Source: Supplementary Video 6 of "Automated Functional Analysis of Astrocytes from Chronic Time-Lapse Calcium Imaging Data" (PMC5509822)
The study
The authors present FASP, software that finds regions of astrocytes sharing a calcium time course in time-lapse recordings and measures their activity, allowing for signals that spread across a region. They test it on synthetic data and on cultured human and rat astrocytes.

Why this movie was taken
It is one of a set of recordings of cultured rat hippocampal astrocytes given different ATP doses (none, 1, 10 or 100 µM); this one has 10 µM. Cells carry the calcium sensor GCaMP6 from a lentivirus (green pseudo-colour, brighter when calcium rises) and are imaged on a confocal microscope. ATP was added during the first several frames and stayed on. Left: original recording. Right: the same recording with red (carmine) outlines drawn by the software around the regions it detected. Each panel is 512 × 512 pixels. The methods give 968 ms per image and a 2 s interval; exact timing of this file is not printed. No scale bar is visible. Identification rests on file number and layout.

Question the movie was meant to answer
How does calcium signal in these cells behave over time with this dose of ATP, and where in the field does it change?

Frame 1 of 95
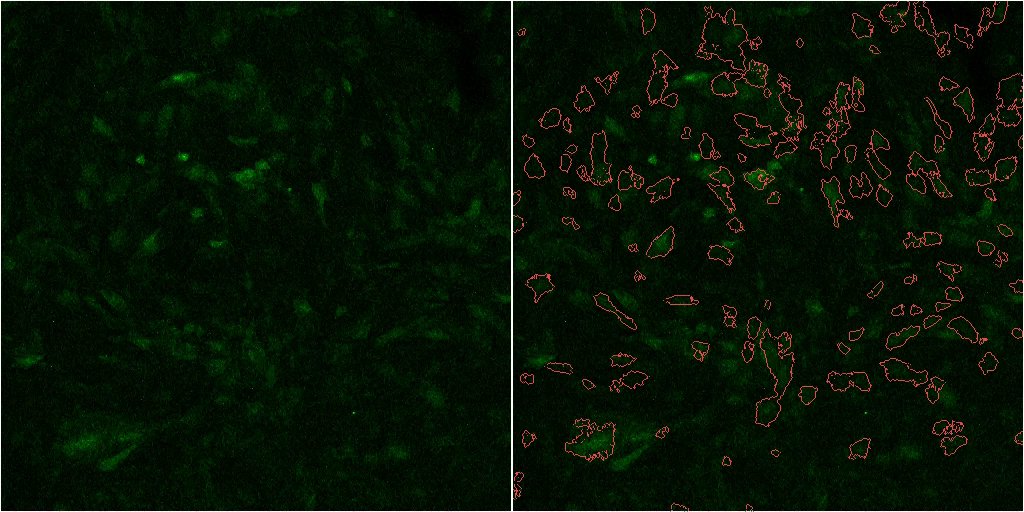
These cultured rat hippocampal astrocytes form a crowded sheet of flat and elongated cells that signal through cytosolic calcium rather than action potentials. From other work, extracellular ATP binds their purinergic receptors: Gq-coupled P2Y receptors drive phospholipase C to make IP3, which opens IP3 receptors on the endoplasmic reticulum and releases stored calcium, while P2X channels can admit calcium from outside. SERCA and plasma-membrane pumps then clear it, and continued store release and refilling can give repeated spikes. Neighbours may pass the signal on through gap junctions or by releasing ATP themselves. The experiment asks how this machinery answers 10 µM ATP that arrives early and stays, and whether cells respond together, in sequence or not at all.

For now most cells appear near rest: GCaMP6 is dim across the sheet, outlining faint somata and tapered processes. A few cells are brighter, including a small cluster above the centre and a large spread cell near the lower left, but one frame cannot separate higher calcium from stronger lentiviral expression, greater thickness or, for the small round spots, unhealthy cells or debris. The software's outlines presumably summarise activity over the whole recording, since many enclose cells that are still dim, so they do not show calcium rising yet.

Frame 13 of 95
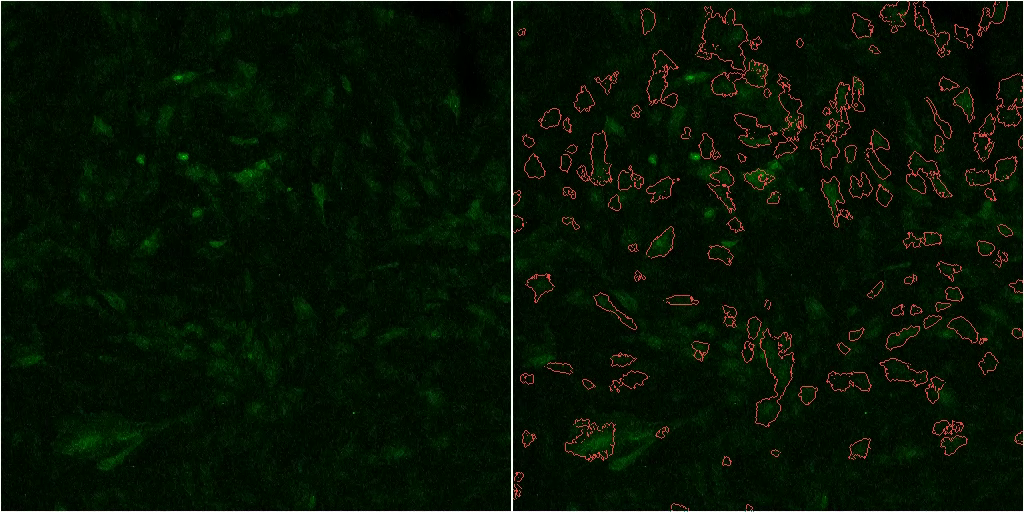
The astrocytes remain near rest through this stretch, with no wave and no field-wide calcium rise. If frames are 2 s apart, it covers about 24 s. The brighter cells, including the cluster above the centre, the small round ones and the large spread cell at the lower left, keep nearly the same GCaMP6 signal throughout. That steadiness makes a passing calcium spike an unlikely cause and favours strong sensor expression, thickness or a lasting high baseline. One tapered cell near the upper right edge is the exception: its signal climbs by about a third between frames 8 and 13, well beyond its own flicker, so its calcium is probably rising a little, though it does not spike.

In other cultured astrocytes, P2Y-driven store release usually follows within seconds of ATP reaching the cell. The quiet therefore probably means that ATP has not yet mixed to an effective concentration here, though slow IP3 build-up towards the release threshold is also possible. The movie marks neither addition nor arrival, so it cannot separate these.

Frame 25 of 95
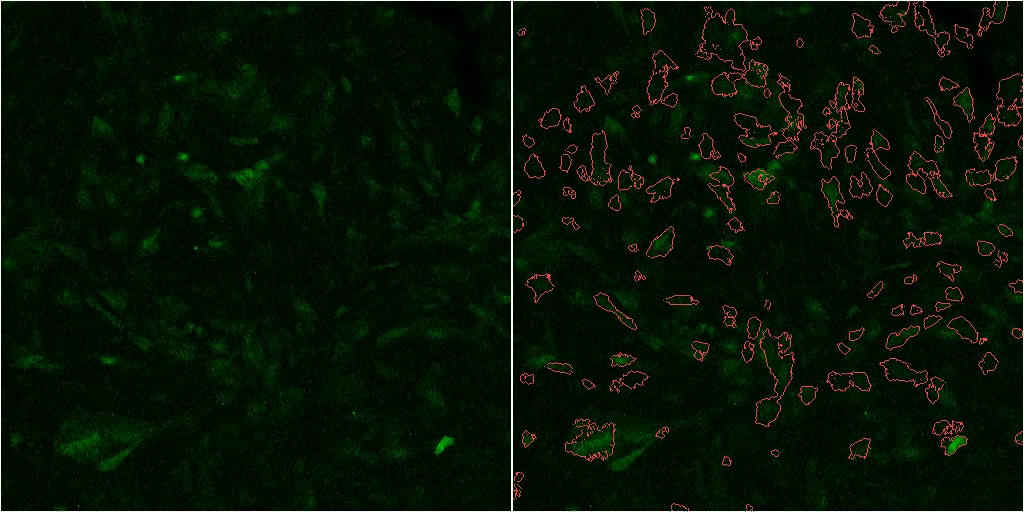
One astrocyte near the lower right now fires the first strong calcium rise of the recording. Its GCaMP6 signal is at background through frame 22, faint at 23 and almost maximal across its compact body at 24, so calcium climbs within about 4 s if frames are 2 s apart. So steep a rise from a dim baseline suggests regenerative store release, in which calcium from the first open IP3 receptors helps open others, though P2X entry could contribute.

A second small cell toward the lower left more than doubles its signal at frame 25, so its own rise has begun. Near the upper right edge a small dim cell flashes weakly at frames 14 to 16 and again at 25, probably brief spontaneous releases, since the first precedes any other activity. The tapered cell above it falls back by 17 and brightens again by 23, so its calcium wavers rather than spikes. The astrocytes between these sites stay near rest, so no wave links them. The lower-right cell could be an especially ATP-sensitive early responder, or it could be firing spontaneously; one event cannot decide.

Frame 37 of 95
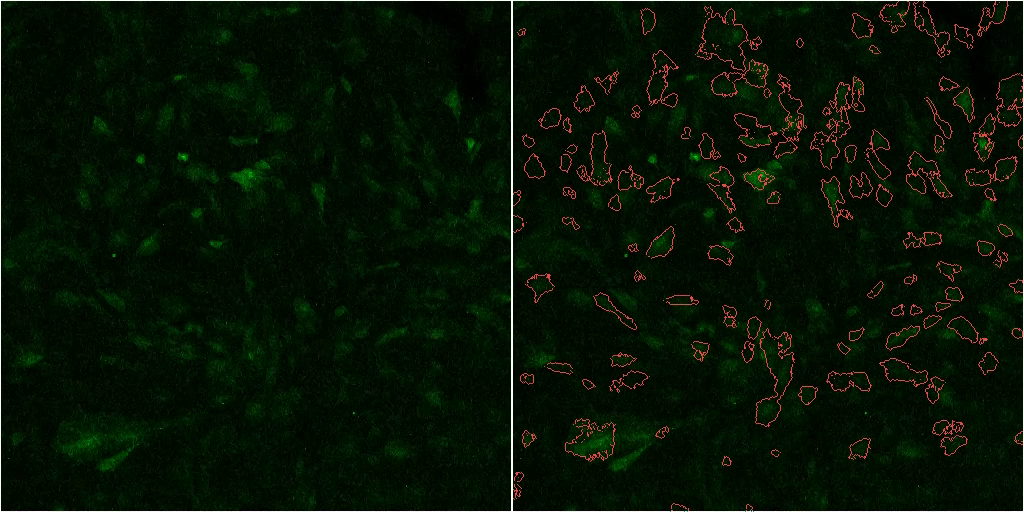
The astrocytes now show brief calcium transients that end without recruiting the sheet. The lower-right cell stays bright through frame 27, fades by 29 and is near background by 31, so its spike lasts roughly 12 to 16 s at 2 s per frame. The small lower-left cell also rises and falls. The large spread astrocyte below it brightens from frame 26, peaks around 29 at about twice its resting signal and largely subsides by 33; the rise is concentrated along one part of the body, while the slender cell beside it barely changes. Its steady brightness was therefore baseline, with a transient now on top. A few dim cells at the left margin rise weakly in the same frames, so the lower-left activity is a local group firing within about 6 s; shared relay is possible, but no moving front is seen.

These declines fit store release ending as IP3 receptors inactivate and pumps clear calcium. The small cell near the upper right edge flashes a third time at 33 to 36. At 37 the compact cell just below it lights up abruptly, and the cluster above the centre gains about a third. Whether ATP drives these scattered events remains unclear.

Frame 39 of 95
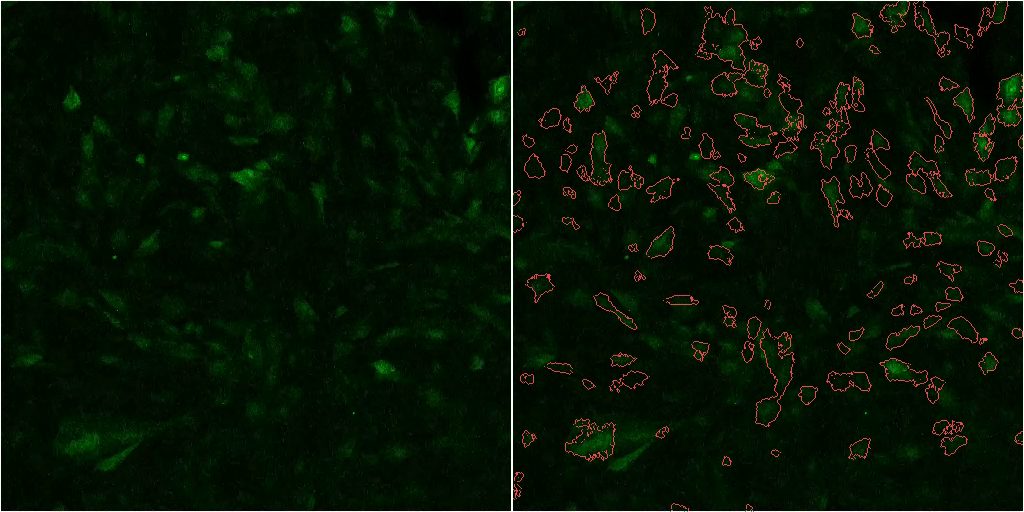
The astrocytes change from scattered firing to a near-synchronous response, with several widely separated cells raising calcium within two frames, about 4 s at the assumed interval. At frame 38 a cell on the upper right edge, one at the upper left and a few along the top brighten; by frame 39 these are stronger, the edge cell's neighbour just below has joined, and a cell at the lower right is bright. Quiet cells lie between these sites and no continuous front links them, so a shared stimulus, probably ATP reaching a threshold concentration and driving P2Y-dependent store release, fits better than relay through gap junctions. Local relay remains possible for the edge pair.

The top-first order hints that ATP arrives from that side, though cells could simply differ in receptor number or threshold. The large lower-left cell does not clearly respond yet. The compact upper-right cell, which I took as independent at frame 37, may instead have been an early responder.

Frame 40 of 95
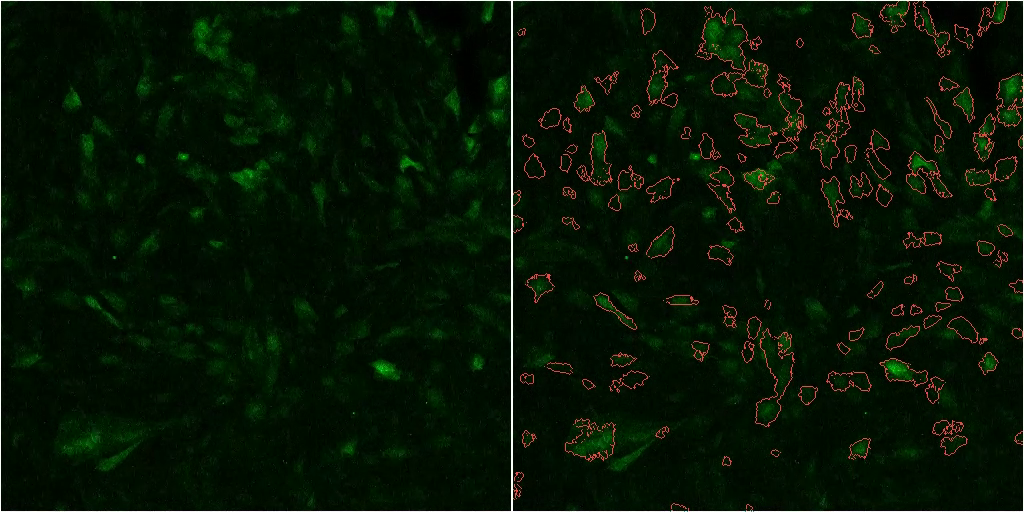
The response is recruiting more astrocytes across the sheet, with new calcium rises within one frame, about 2 s at the assumed interval. A branched cell inside the upper right edge goes from almost background to one of the brightest in its neighbourhood, so its stores probably released abruptly once IP3 crossed threshold. An elongated cell in the upper right corner flares just as abruptly. The cell cluster at the top, an elongated cell at the upper left, a slender cell left of centre and a small cell near the bottom also brighten, and the lower-right responder keeps climbing. Meanwhile the first responder on the upper right edge has already dimmed somewhat, perhaps as pumps and receptor inactivation overtake release.

Recruits appear in both halves with quiet cells between them, which further favours bath ATP acting on cells with different sensitivities or delays. About two thirds of them still lie in the upper half, so a top-first bias persists without forming a front. Within the top cluster, where cells touch, local relay remains possible. The large lower-left cell still shows no clear rise.

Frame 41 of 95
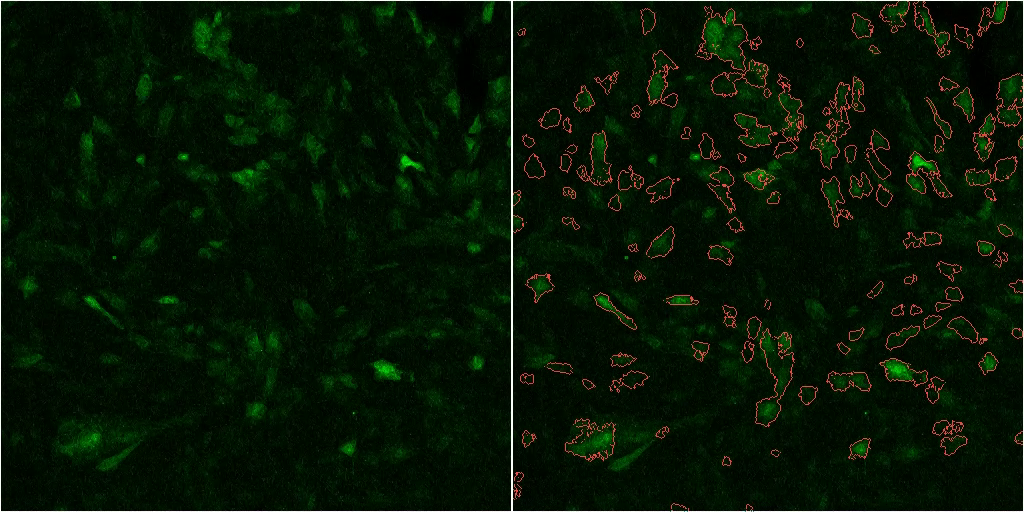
The ATP response is still recruiting astrocytes while the earliest responders decline, so the sheet now holds cells at different phases of the calcium cycle. The branched cell inside the upper right edge climbs further, and the cell just below it brightens. A compact cell near the right edge at mid-height goes from almost background to clearly bright in one frame, about 2 s at the assumed interval, as abruptly as regenerative store release would predict. A small cell left of centre, a pair below the centre and a broad cell right of the upper cluster also rise. Meanwhile the early upper-left cell and the first upper-right edge responder dim, probably as pumping overtakes release.

New recruits remain scattered, which still favours shared ATP with cell-specific delays. The branched cell and its neighbour could reflect local relay, but similar timing would look the same. The large lower-left astrocyte now fires a second time: the part of its body that lit up in its first transient rises to about 45% above rest. That first spike ended only about 16 s ago, so its stores and IP3 receptors have recovered enough to release again.

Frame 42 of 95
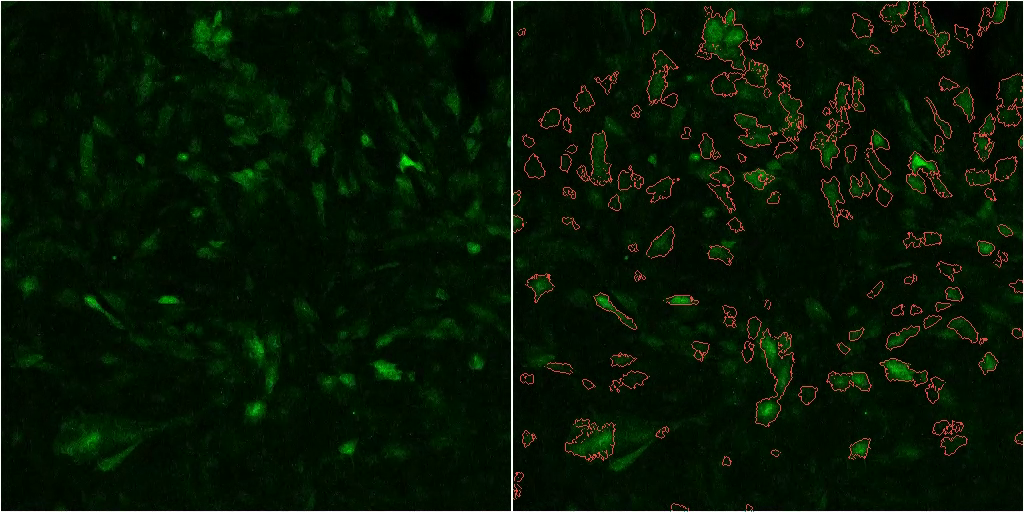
The ATP response now recruits astrocytes in both halves at about the same strength, while the earliest cells along the upper edges continue to decline. Below the centre, one cell of the pair that began rising last frame brightens strongly, and the elongated cell beneath it and the rounded cell at its lower end climb too, the rounded one having started a frame earlier. Two small cells to their right and an elongated cell just above the lower-right responder also light up, whereas that responder has passed its peak and begins to fall.

This local grouping makes gap-junction or released-ATP relay more plausible here. However, the cells rise together without a visible front, and the other member of the pair dims slightly beside its rising neighbour, so shared bath ATP with cell-specific delays still explains it. In the upper half, a compact upper-right cell switches on and the right-hand cell of the top cluster strengthens. The large lower-left astrocyte holds the level it reached last frame, well above rest, so its second response is sustained rather than a flicker.

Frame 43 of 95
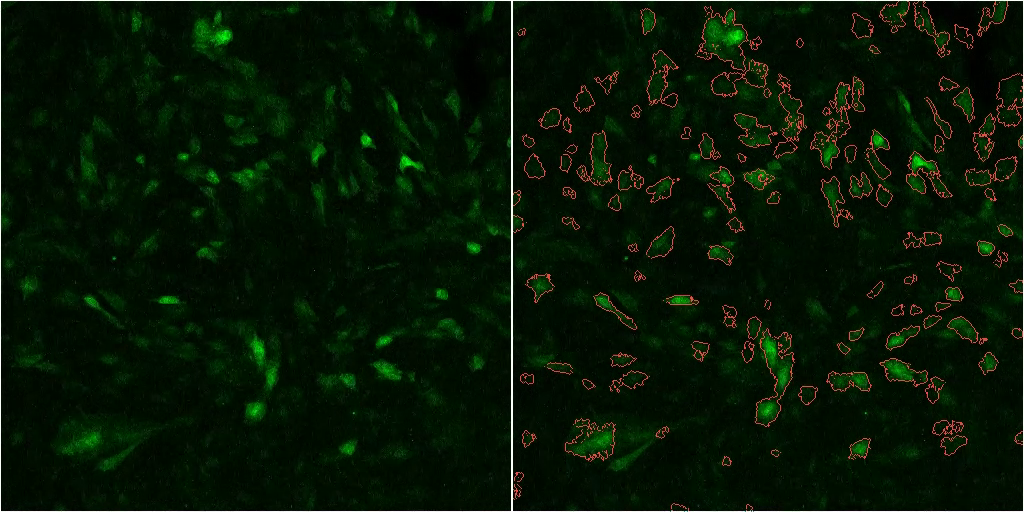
The ATP response keeps recruiting astrocytes across the sheet, with most of this frame's new rises in the upper half and along the right side. Within one frame, a cell right of the upper centre climbs and a small cell just left of the broad central one brightens sharply, a small cell in the lower right goes from faint to clearly bright, and a slender upper-right cell rises, its upper part ahead of its lower part. The compact upper-right cell and the elongated cell above the lower-right responder climb further, while that responder keeps dimming.

In the top cluster, the right-hand cell surges while the cells touching it hold or fade slightly. Contact therefore does not lock their calcium together; delayed relay remains possible, but separate IP3 thresholds and store release in each cell explain it equally well. The branched cell holds near its peak, so release and clearance are probably close to balance. The large lower-left astrocyte reaches about 60% above rest, roughly half the height of its first transient. Incompletely refilled stores or partly inactivated IP3 receptors could explain the smaller repeat.

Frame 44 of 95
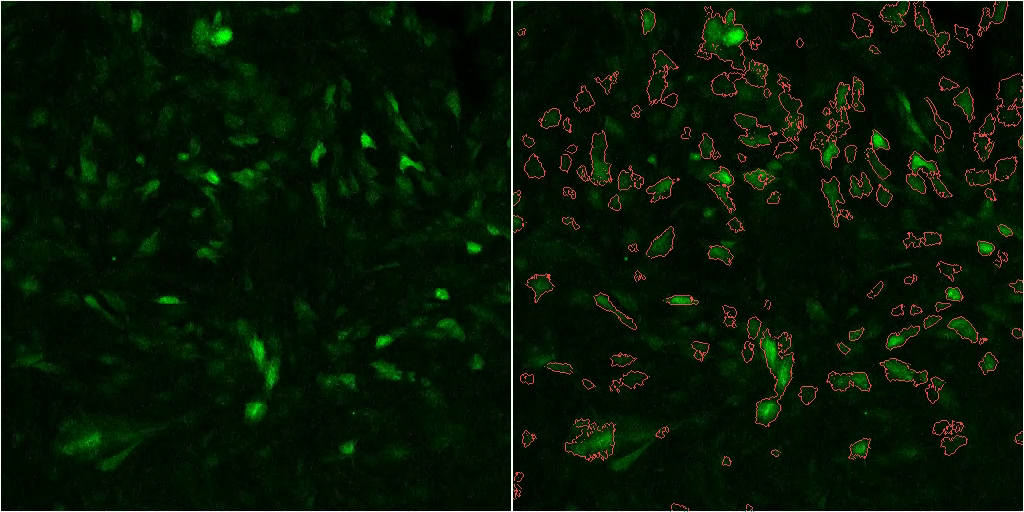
The ATP response is still building: more than twice as many astrocytes brighten as dim in this interval, and new cells keep joining at a slower pace. A cell left of centre, one at the upper right and several in the lower right come up. The small astrocyte beside the broad central cell and the small lower-right cell brighten further, so each takes at least two frames, about 4 s at the assumed interval, to build its signal. Both store release and GCaMP6's own response time could contribute to that climb. The compact upper-right cell and the elongated cell above the lower-right responder also climb.

Earlier recruits are letting go. The lower-right responder dims clearly and the branched cell falls slightly from its plateau, so clearance probably exceeds release there. Because ATP remains in the bath, these declines more likely reflect IP3-receptor inactivation, store depletion or P2Y desensitisation than loss of agonist. Beside the falling lower-right responder, a small cell that came up by frame 42 holds while another just beyond it now starts, an order that could be local relay. The large lower-left astrocyte stays near the peak of its second transient.

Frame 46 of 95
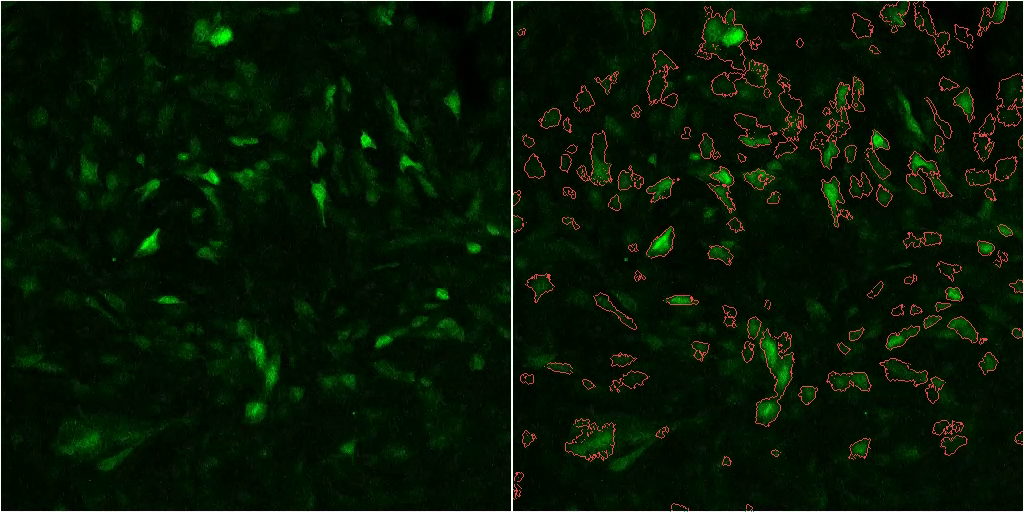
Recruitment continues while decline spreads: several astrocytes join about seven or eight frames after the collective response began, roughly 14 to 16 s at the assumed interval. An angular cell left of centre starts rising steeply at frame 45 and is among the brightest by 46. A tapered cell right of the upper centre gains at 45, then brightens through its soma and into its thin lower process by 46. A cell near the upper right edge and a small one beside the rounded lower cell also rise. The cell in the upper right corner, which first fired at frame 40 and had faded to less than half, surges again at 46, so it is already on a second spike.

The late recruits are far apart with no front between them, again suggesting shared ATP acting on cells that differ in receptor number, IP3 production or store threshold. Meanwhile the lower-right responder, the compact mid-height cell near the right edge and the small cell near the bottom fade, consistent with clearance outpacing release. The large lower-left astrocyte is also coming down from its second transient.

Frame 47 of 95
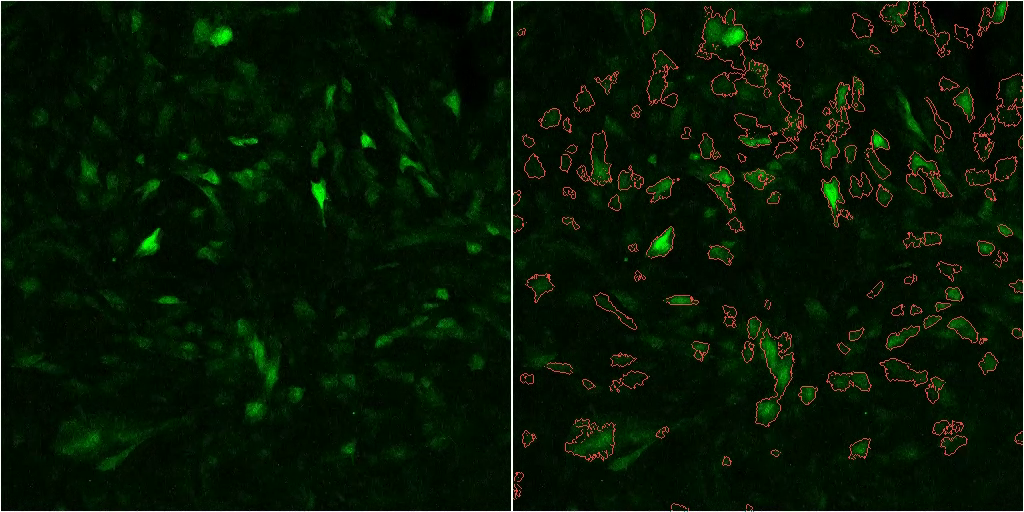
The ATP response now tips towards decline in most active astrocytes, while the latest responders still climb. The tapered cell right of the upper centre brightens again, through its soma and into its lower process, and the angular cell left of centre rises by about another quarter, so each has been gaining calcium for about three frames, roughly 6 s at the assumed interval. The small cell beside the rounded lower cell and the repeating corner cell gain too.

The lower group that rose together around frame 42 now fades together, as do the elongated cell above the lower-right responder and the small cell beside the broad central one. Their shared decline after a shared onset suggests similar transient durations, probably set by IP3-receptor inactivation and SERCA clearance within each cell. The cell just above the tapered one dims while its neighbour surges; delayed relay between them is possible, but different response delays explain this as well. The large lower-left astrocyte keeps sinking towards rest, its second transient lasting little more than 12 s.

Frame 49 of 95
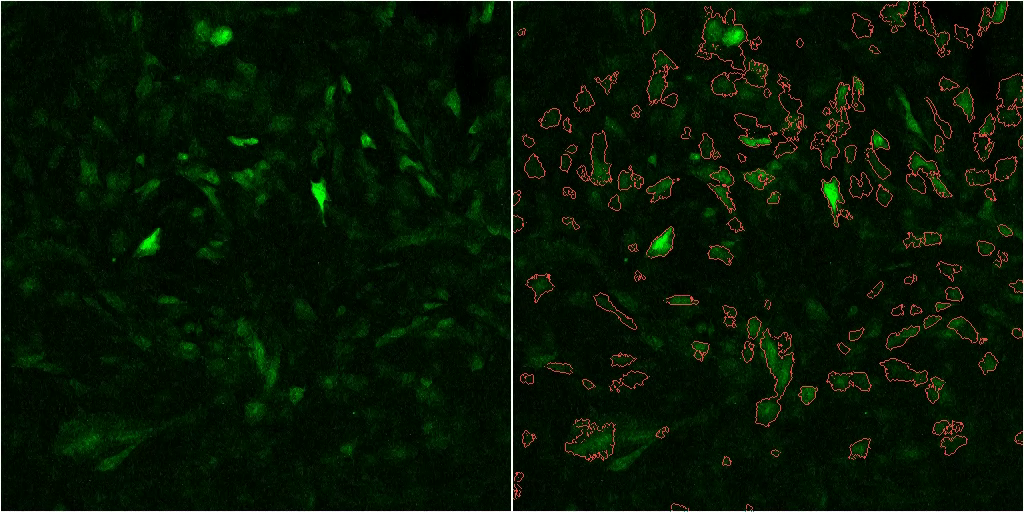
The astrocyte sheet is now coming down from its ATP response, with clearance outpacing release in most active cells. From frame 47 to 49, roughly 4 s at the assumed interval, GCaMP6 falls clearly in the compact cell upper right of the tapered one, in the lower group below the centre and in the small cells of the lower right. The tapered cell and the angular cell left of centre stay near their peaks, although the cells around them dim; they started six or more frames after the first responders, so their release phase is probably still running.

A few cells go the other way. Beyond the faded lower-right responder, two dim cells brighten in turn, extending a row that has come on one cell after another, outward from it, since frame 39. That order suggests slow local relay, by gap junctions or released ATP, though cells with graded delays could mimic it. Near the upper right edge the small cell that flashed before the burst fires again at 48 to 49, and an elongated upper-left cell starts a weak second rise. With ATP presumably still present, the general decline suggests receptor desensitisation, IP3-receptor inactivation or store depletion.

